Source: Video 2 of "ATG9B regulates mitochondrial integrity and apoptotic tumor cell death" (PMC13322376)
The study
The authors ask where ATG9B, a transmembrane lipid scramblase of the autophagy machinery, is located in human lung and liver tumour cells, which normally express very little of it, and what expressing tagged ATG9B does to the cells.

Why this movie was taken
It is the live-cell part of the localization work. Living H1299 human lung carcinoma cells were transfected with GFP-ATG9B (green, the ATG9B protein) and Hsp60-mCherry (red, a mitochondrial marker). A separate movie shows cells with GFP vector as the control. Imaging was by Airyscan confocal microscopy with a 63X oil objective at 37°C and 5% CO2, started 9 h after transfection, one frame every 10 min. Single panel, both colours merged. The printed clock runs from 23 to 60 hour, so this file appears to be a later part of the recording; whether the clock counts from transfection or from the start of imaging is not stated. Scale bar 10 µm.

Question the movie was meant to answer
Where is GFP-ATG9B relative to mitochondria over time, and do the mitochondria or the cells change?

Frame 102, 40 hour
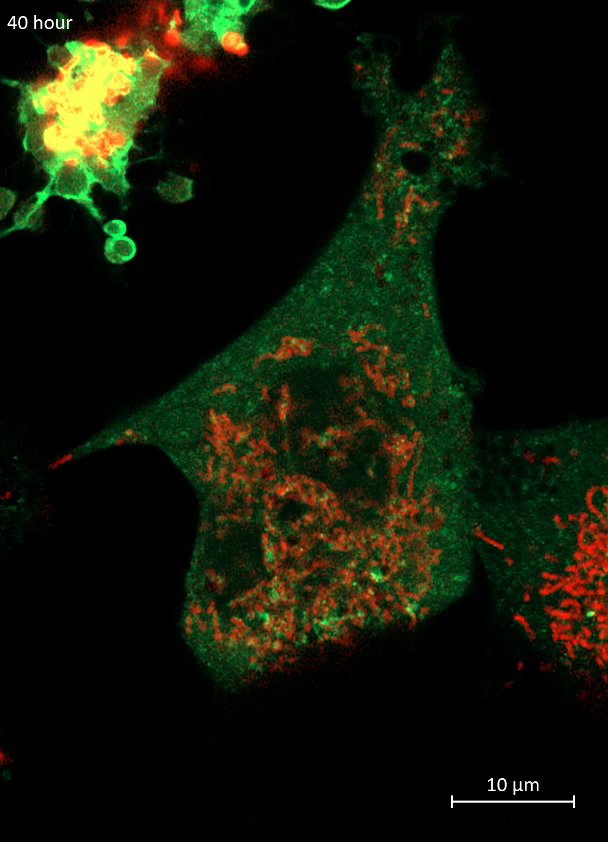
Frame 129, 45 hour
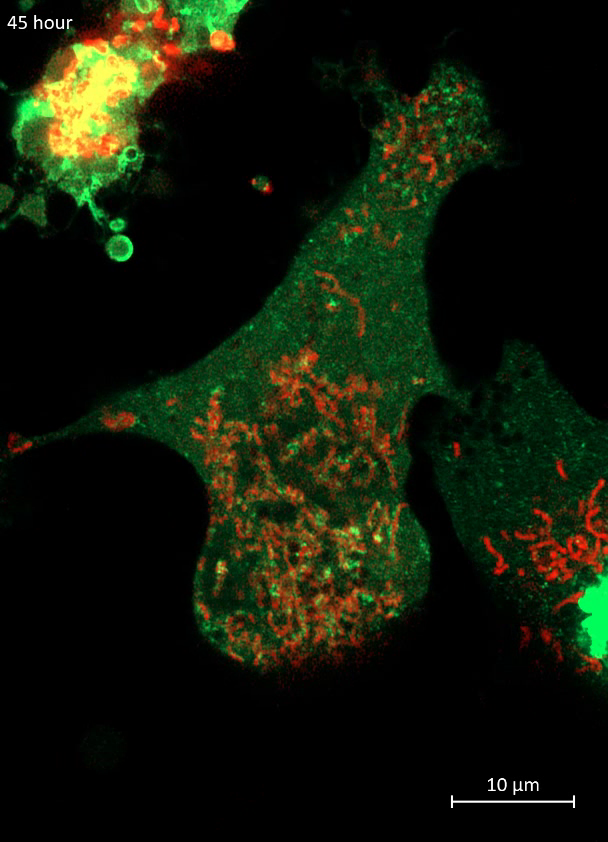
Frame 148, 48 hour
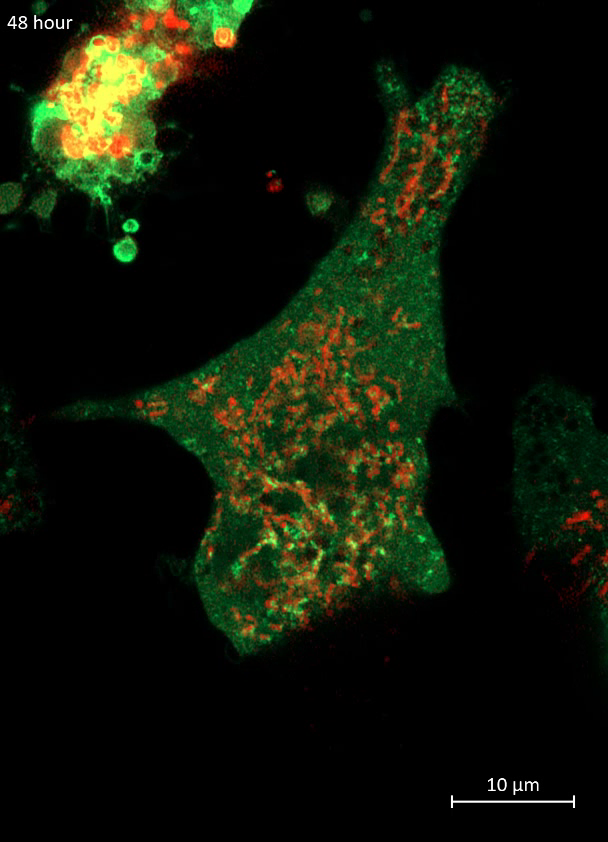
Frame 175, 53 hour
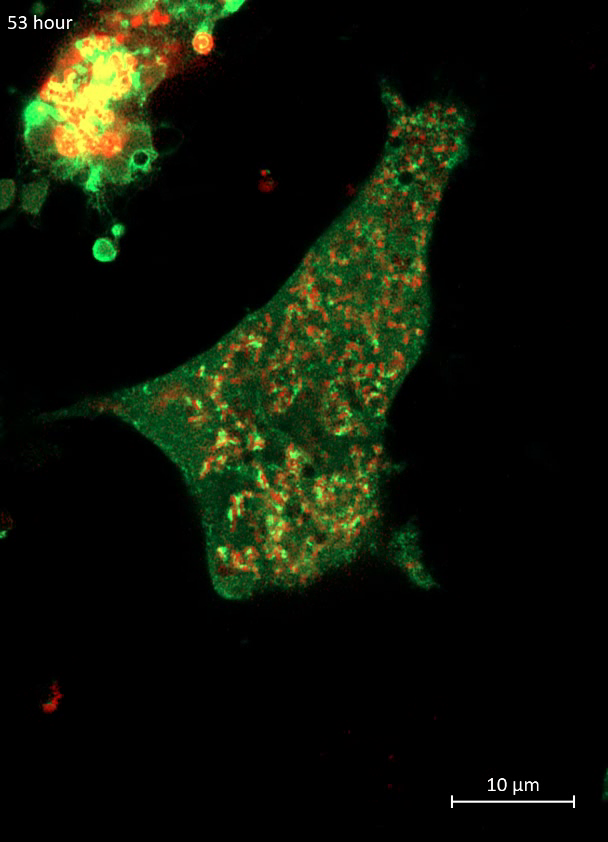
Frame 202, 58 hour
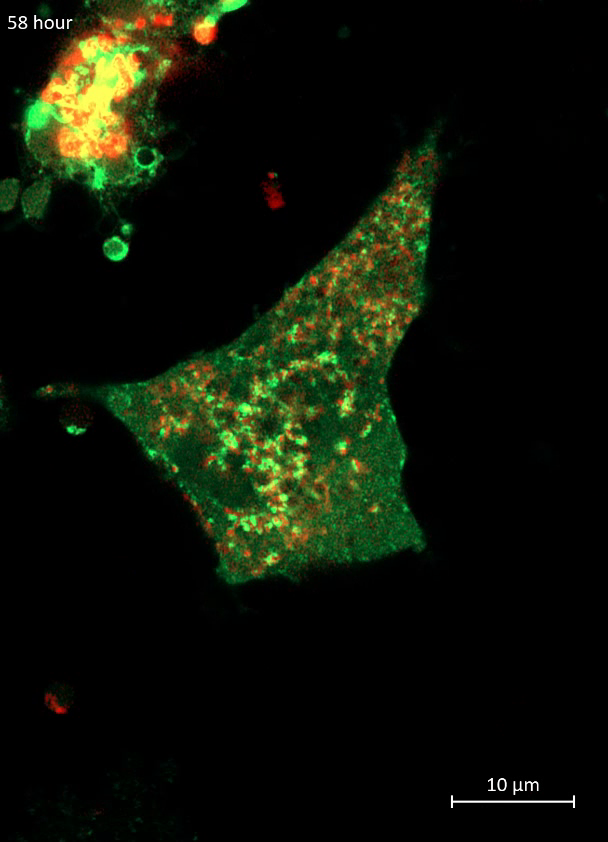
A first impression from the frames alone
ATG9B changes from perinuclear clusters to strands along mitochondria, hours after its level has risen. Frames: bright ATG9B clusters between mitochondria break up soon after 44 h. From about 47 h short ATG9B strands follow Hsp60 tubules, including a fairly isolated tubule at 49-52 h. Diffuse ATG9B had already been rising, and levels off at about 49 h. Inference: one compartment may fill or disperse before ATG9B appears on mitochondria or on apposed ER or autophagic membrane. If only detection of a constant weak pool were improving, aligned strands should have grown out of the earlier pattern without the clusters being lost. Starvation disperses Golgi ATG9B in HEK293A cells (PMC10936676), so nutrient loss is a competing trigger.

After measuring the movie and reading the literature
ATG9B gathers on mitochondria unevenly within one cell
In the one cell measured, a compact ATG9B cluster beside the nucleus mostly breaks up at about 37-40 h, and ATG9B later marks mitochondria in the lower half of the cell while mitochondria in the upper half stay nearly free of it until about 50 h, although the ATG9B between mitochondria is equally bright in both halves.

Everything about regional timing here rests on one cell in one plane, and no test available can show protein moving from cluster to mitochondria. With that said, the first reader saw a real change but misplaced and over-ordered it.

Early on the cell has a compact perinuclear ATG9B cluster lying between mitochondria. It is intact at frames 80-82 (about 37 h) and broken up by 84-98, 4-7 h before the stated 44 h. Off-mitochondria bright area halves, 5.3% to 2.7%, between frames 79 and 97, recovers partly to 3.5% by frame 121, then falls again. The reader's break-up after 44 h is this second, smaller step. A focus shift may contribute to the first, since the lower edge becomes hazy then and mitochondrial red dips.

ATG9B does build up on mitochondria: the lower-body excess over adjacent cytoplasm rises from 3-4 counts at frames 55-61 to 20 at frame 151 and about 40 at the end. But short strands on mitochondria over the nuclei are present from frame 1, together with the clusters. This meets the coexistence part of the reader's own refutation test, though without a Z-stack. Replacement of one pattern by another is not supported; a shift between coexisting pools is.

The second refutation test, simple scaling with brightness, is not met. At frames 148-154 green beside mitochondria is equal in the two halves (61-67), yet the excess on mitochondria is 22-28% below and 4-5% above. Upper mitochondria acquire ATG9B from about 50 h (break 156, 150-162), around when they become short pieces. Against a clean order, the halves were alike before frame 50, the lower half exceeds its own start only at about frame 130, and its fitted onset is wide enough to overlap the upper one. A delay in hours cannot be given.

Free GFP and a neighbour with bright Hsp60 show no positive excess, so bleed-through does not explain the late rise, although it may explain much of the early upper signal. In Movie S3, 1 of 2 ATG9B cells moves from puncta to mitochondria within about three hours; the other reaches the same brightness without doing so until it collapses. Shared medium makes nutrient loss alone insufficient for recruitment, but it could still disperse a Golgi-like cluster, as in starved HEK293A cells.

The paper already reports puncta giving way to lines along mitochondria, both locations in one cell, and a tipping point with expression. Cluster loss and the regional difference are not reported there. Their cause is untested. Photoconverting the cluster with Z-stacks, and regional ratios in many cells, would decide.

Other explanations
1. Total expression passes a threshold (the authors' 'tipping point'). For: GFP and association both rise late. Against as sole cause: four- to sevenfold different excess at equal ring green (frames 148-154); unequal S3 cells at equal brightness. About 20% as sole cause, likely a contributor.
2. Focus or shape change. For: the lower edge becomes hazy at frames 80-96, mean red on mitochondria dips from 118 to 101 between frames 64 and 85, the cell contracts, and bright clusters partly recover at frames 103-121, as expected if some had left the plane. Against: relative red contrast in the lower body does not fall (0.34 to 0.37). About 10% for everything, about 35% as a contributor to the 37-40 h loss.
3. Bleed-through or crowding. For: a 5% bleed-through assumption removes most of the early upper excess. Against for the late rise: neighbour, free-GFP and shifted-mask controls. Under 5% for the late rise.
4. Nutrient loss. For: Golgi ATG9B disperses in starved HEK293A (PMC10936676); nearly two days in the dish. Against as sufficient for mitochondrial build-up: two cells sharing medium differ in S3. About 20% as trigger of cluster loss; no fresh-medium control exists.
5. Golgi breakdown or mitochondrial fragmentation in a stressed cell. Upper mitochondria become short pieces at about frames 172-190 together with ATG9B; order not resolved. About 30% as a contributor.
6. Strands on apposed ER or phagophore: not excluded.

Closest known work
Nearest opened: PMC13322376 (source): same puncta-to-linear recruitment and the same two locations. Left as new: early coexistence as a time course, stepwise cluster loss, and the regional difference at equal ring brightness, each in 1 cell. PMC10936676 (opened, passages): GFP-ATG9B leaves GM130 Golgi in HEK293A after 2 h EBSS; same dispersal, by starvation, mitochondrial recruitment not reported in the passages read. PMC5450315 (opened, passages): thapsigargin mobilises Atg9/Bif-1 vesicles from Golgi in U2OS; same Golgi exit, destination LC3 bodies. Abstracts only: PMC5780041 and PMC7480101 (ATG9A in Parkin/ubiquitin mitophagy; other paralogue and trigger), PMC5589231 (live BAX recruitment), PMC8301041 (perinuclear-to-peripheral Tom20 gradients between mitochondria).

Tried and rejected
The whole-cell on/beside ratio looked flat at frames 100-150 and hid opposite regional trends. A profile by image row was confounded by mitochondria over dark nuclei, so nuclear backdrop was masked. Spot eccentricity stayed at 0.75-0.81 and did not detect strands. Breakpoints for cluster loss (68, 58-118), off-mitochondria area (98, 74-116) and lower onset (96 or 136, wide) cannot prove an order. An earlier draft of mine gave a delay of about 10 h and cluster-led build-up; withdrawn because the intervals overlap and the lower ratio does not exceed its own starting value until about frame 130. The mask is unreliable near frame 43 (area jump), within the large frame-to-frame changes at 40-48. The regional test in Movie S3 was not run, for lack of remaining calls.

